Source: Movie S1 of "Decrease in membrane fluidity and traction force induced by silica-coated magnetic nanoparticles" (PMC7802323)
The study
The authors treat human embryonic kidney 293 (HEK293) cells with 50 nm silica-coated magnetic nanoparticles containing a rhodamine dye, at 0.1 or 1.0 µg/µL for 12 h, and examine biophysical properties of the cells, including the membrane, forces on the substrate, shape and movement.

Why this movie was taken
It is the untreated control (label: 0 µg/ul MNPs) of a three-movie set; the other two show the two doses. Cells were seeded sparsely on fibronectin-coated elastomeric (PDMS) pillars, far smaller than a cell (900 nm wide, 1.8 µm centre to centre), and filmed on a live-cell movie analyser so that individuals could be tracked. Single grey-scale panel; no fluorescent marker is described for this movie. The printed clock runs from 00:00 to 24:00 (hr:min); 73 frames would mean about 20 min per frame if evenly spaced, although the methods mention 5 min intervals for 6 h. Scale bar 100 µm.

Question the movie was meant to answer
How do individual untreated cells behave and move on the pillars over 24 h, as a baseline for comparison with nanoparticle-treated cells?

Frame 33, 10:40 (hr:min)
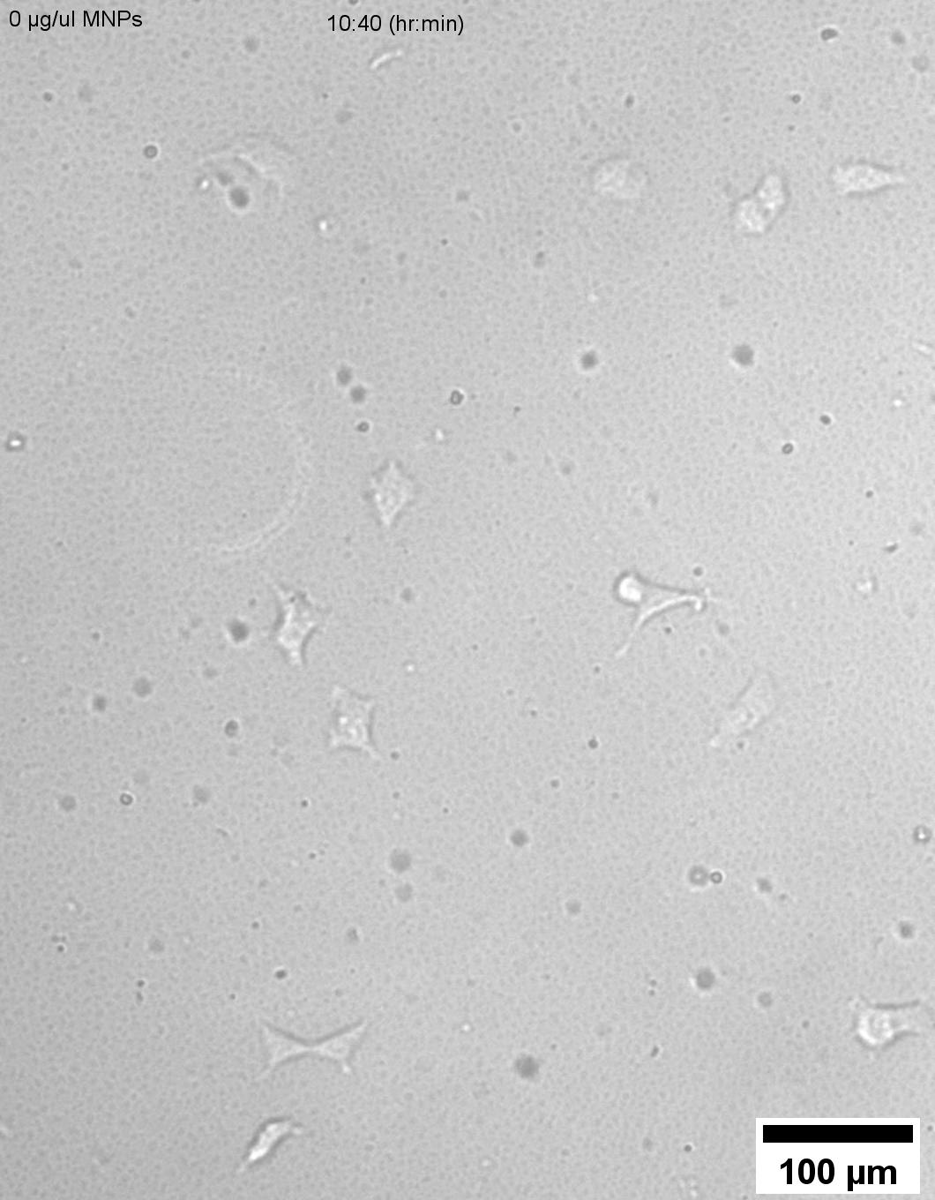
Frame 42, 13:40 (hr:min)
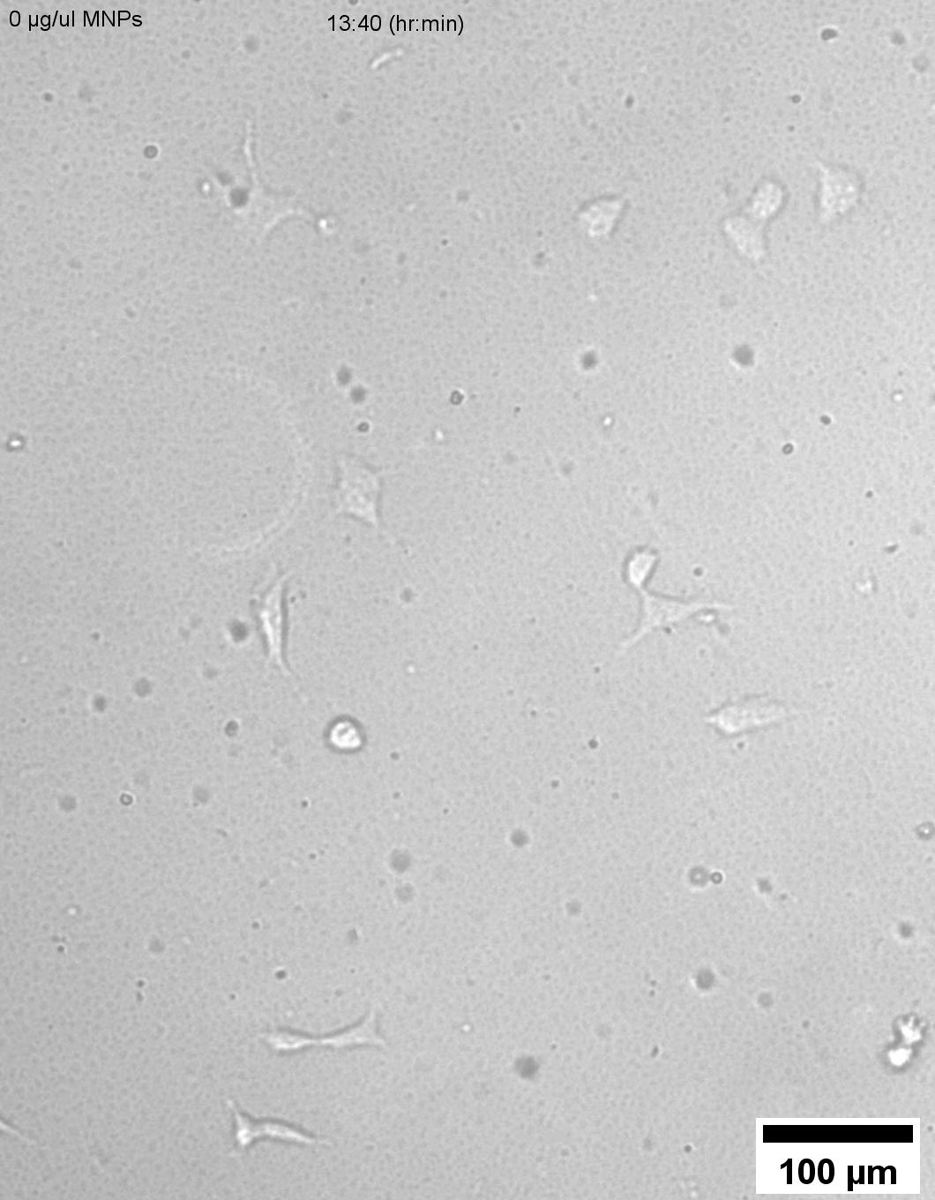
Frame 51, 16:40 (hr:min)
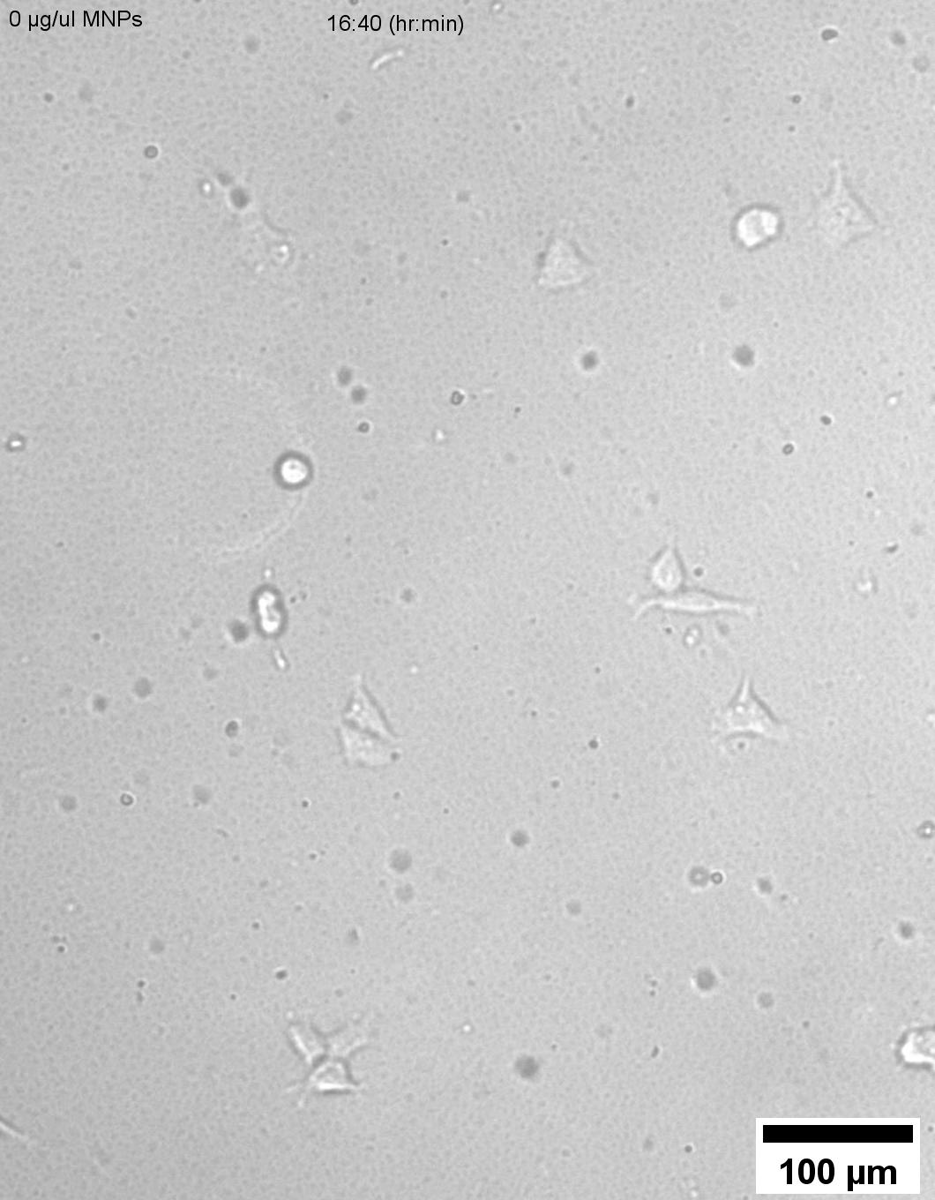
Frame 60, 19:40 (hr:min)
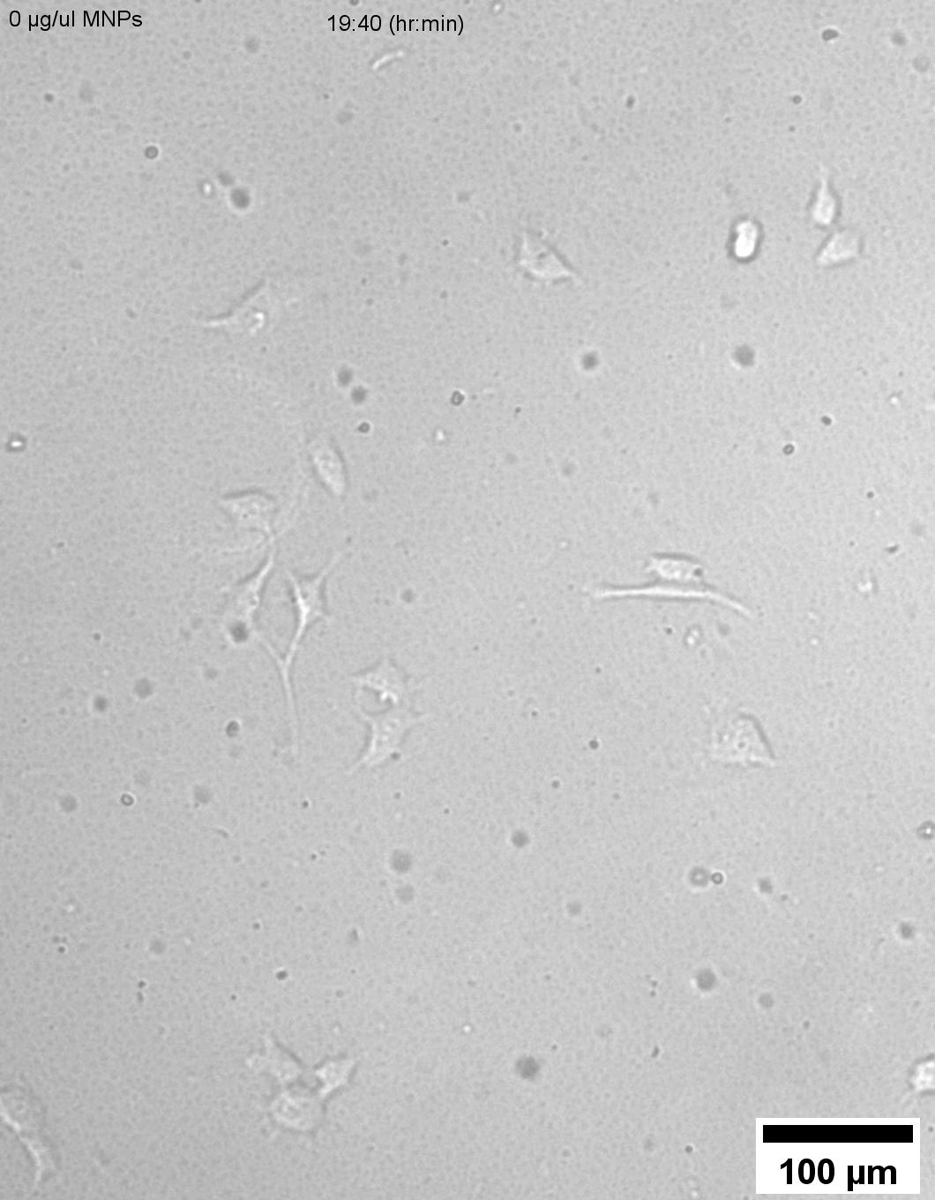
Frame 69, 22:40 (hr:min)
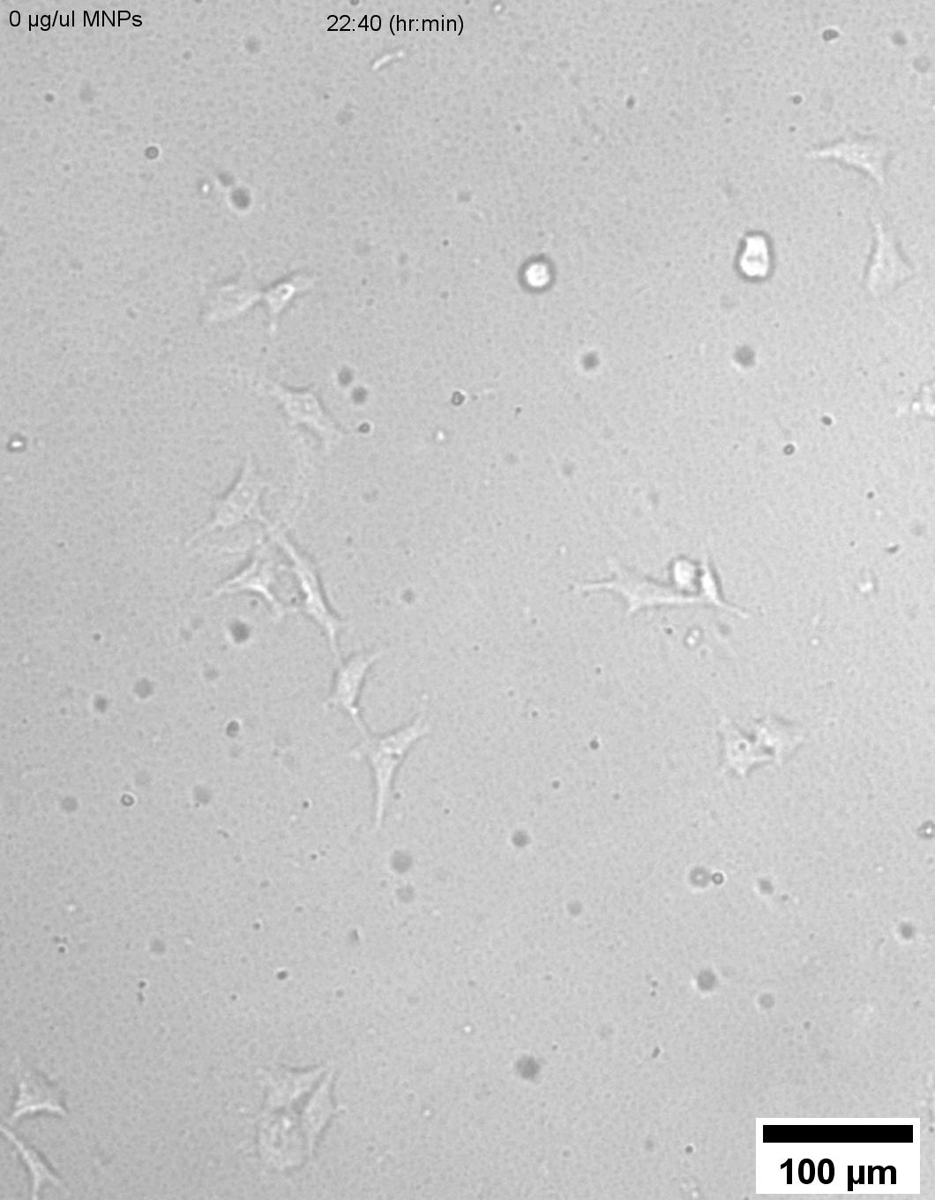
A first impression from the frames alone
Two daughters divide, flatten, then draw back into one bright, unspread body for about seven hours. Frames: two bright spheres at 09:20 flatten into two greyer lobes by 10:00-11:20. They are still distinct but joined at 12:20-13:40, compact by 15:00-15:40, and one bright outline by 16:20-17:40. A cleft shows again at 20:20 and 22:40, and the body never spreads again by 23:40, while other daughters flatten and often part. Established: failed abscission can leave binucleate cells, and poorly adherent epithelial-type cells can form cell-in-cell structures by entosis. Inference: candidates are late furrow regression, one sister internalising or climbing on the other, or joint loss of adhesion before death. Because both lobes had spread first, simple failure to attach does not explain it. The mother was the longest-unspread cell, so weak adhesion may link the two stages.

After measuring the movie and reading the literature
Newborn sister cells spread, then bunch up together
In 1 of 4 clearly followable divisions in this untreated movie, two newly divided kidney cells flattened side by side, then drew together about six hours later into one compact body that kept changing shape; unlabelled images cannot tell whether they stayed two cells, although a similar pair in a sister movie later opened out again into two lobes.

The decisive test cannot be run: no membrane, nuclear or death label exists, so whether the body is two cells or one is unsettled.

What is seen is clear. A control cell sits round for nine hours and divides at 09:20; its daughters flatten in contact until about 15:00, then draw together. By 16:40 they are one compact bright body, still so at 23:40. Brightness above background falls from about 42 in the mother to 15-20 in the spread pair, then returns to 37-46. Footprint is a weaker measure: it shrinks to about 950 µm2 and later regrows to about 1100-1280, so the body does enlarge somewhat. Drift and focus do not explain the change. The last frame is a splice of the scene near 11:40 and is excluded.

How common is it? I followed divisions by hand. The sequence occurred in 1 of 4 clear cases in the control and 1 of 7 in the low-dose movie, 2 of 11 in all. The high-dose movie was too crowded to score. In the low-dose case the daughters were only partly flat before merging, kept one outline for about ten hours, then opened into two lobes still touching at the end. This suggests, without proving, that such pairs can remain two cells.

My best reading, about 60%, is that weakly attached sisters cling together and pull up off the pillars. Three results go against it or limit it. My automatic cleft score failed to separate single from joined bodies, so internal divisions are seen only by eye. A bottom cell in the same movie furrows and then becomes one body within about 20 minutes, so failed division may occur here; I raised that rival to about 20%. And the suggested link to a poorly adherent mother is not a rule: 2 of 4 such mothers gave compact pairs. Death is unlikely, given seven hours of shape change, unlike a pair in the high-dose movie that I read as dying. Engulfment is unproved; known mitotic entosis happens during or soon after division.

The source paper plots only distance and speed from these movies and does not describe such pairs in the passages, figures and legends checked. The nearest opened paper shows single interphase cells rounding actively after partial detachment. What is left is a spontaneous, paired version hours after division: a modest new case of a known kind.

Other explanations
1. Late furrow regression or failed abscission giving one binucleate cell: about 20%, raised after the census. For: single outline in frames 53-59; and in the same control movie a bottom cell furrows at frames 21-22, then is one narrow body from 23 onward, which looks like a division that failed. Against: that merger took about 20 min, whereas this pair showed two spread lobes for about 5 h; dividing lines reappear at 62 and 66-69. Not excluded.
2. One sister engulfed by, or lying on, the other: about 12%. For: uneven inner texture at 49-51 and 57-59. Against: no vacuole or crescent host resolved; merging began about 6 h after division, whereas published mitotic entosis occurs during or shortly after mitosis.
3. Joint loss of adhesion before death: about 4%. Against: shape changes, protrusions and partial enlargement for about 7 h. The pair in S3 that I read as dying becomes a flat ghost with two bright dots. No death dye.
4. Preparing for a new mitosis: about 2%; over 6 h compact with no division.
5. Focus, drift or splice artefact: under 2%.
Separate question of trigger: contact with the flat neighbour at frames 44-45, 49 and 52 coincides with retraction, one event, untested.

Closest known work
Nearest opened: PMC10165398 (passages): interphase cells round up actively by actomyosin after partial loss of substrate adhesion, and contractility detaches HEK293T. Same: rounding outside mitosis. Differs: single cells, chemically triggered. Left as new: only that a sister pair did it together, spontaneously, about 6 h after division.
PMC5340403 (passages): organoid assembly as a balance of substrate adhesion and cohesion, citing Steinberg and co-workers 2001. Differs: many cells of mixed types on gels.
PMC10104879 (passages): mitotic cells weaken matrix adhesion and strengthen cell-cell adhesion, including between daughters before spreading. Differs: around mitosis, not hours later.
PMC5505699 (passages): mitotic entosis, including daughter into daughter. Differs: other cell lines, during or shortly after mitosis.
Abstract only: PMC7614879, PMC6361217.
No match found for a HEK293 sister pair that spreads and then compacts; searches covered titles and abstracts only.

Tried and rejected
First segmentation lost the pale lobes in frames 32-47; replaced by a check. Dark-line cleft score rejected as proof. Frame 73 rejected as a splice. Weak-adhesion lineage as a rule rejected: 2 of 4 late-spreading mothers. Census contrasts in the control: the central pair (frames 40-43) and two left pairs (frames 51-52) do not compact. Not scored: lower-right pair leaves the field; bottom cell at frame 21 merges at once; bottom object already two-lobed at frame 1; upper-right frame-58 pair, followed under 5 h; other late divisions. S3 not scored.

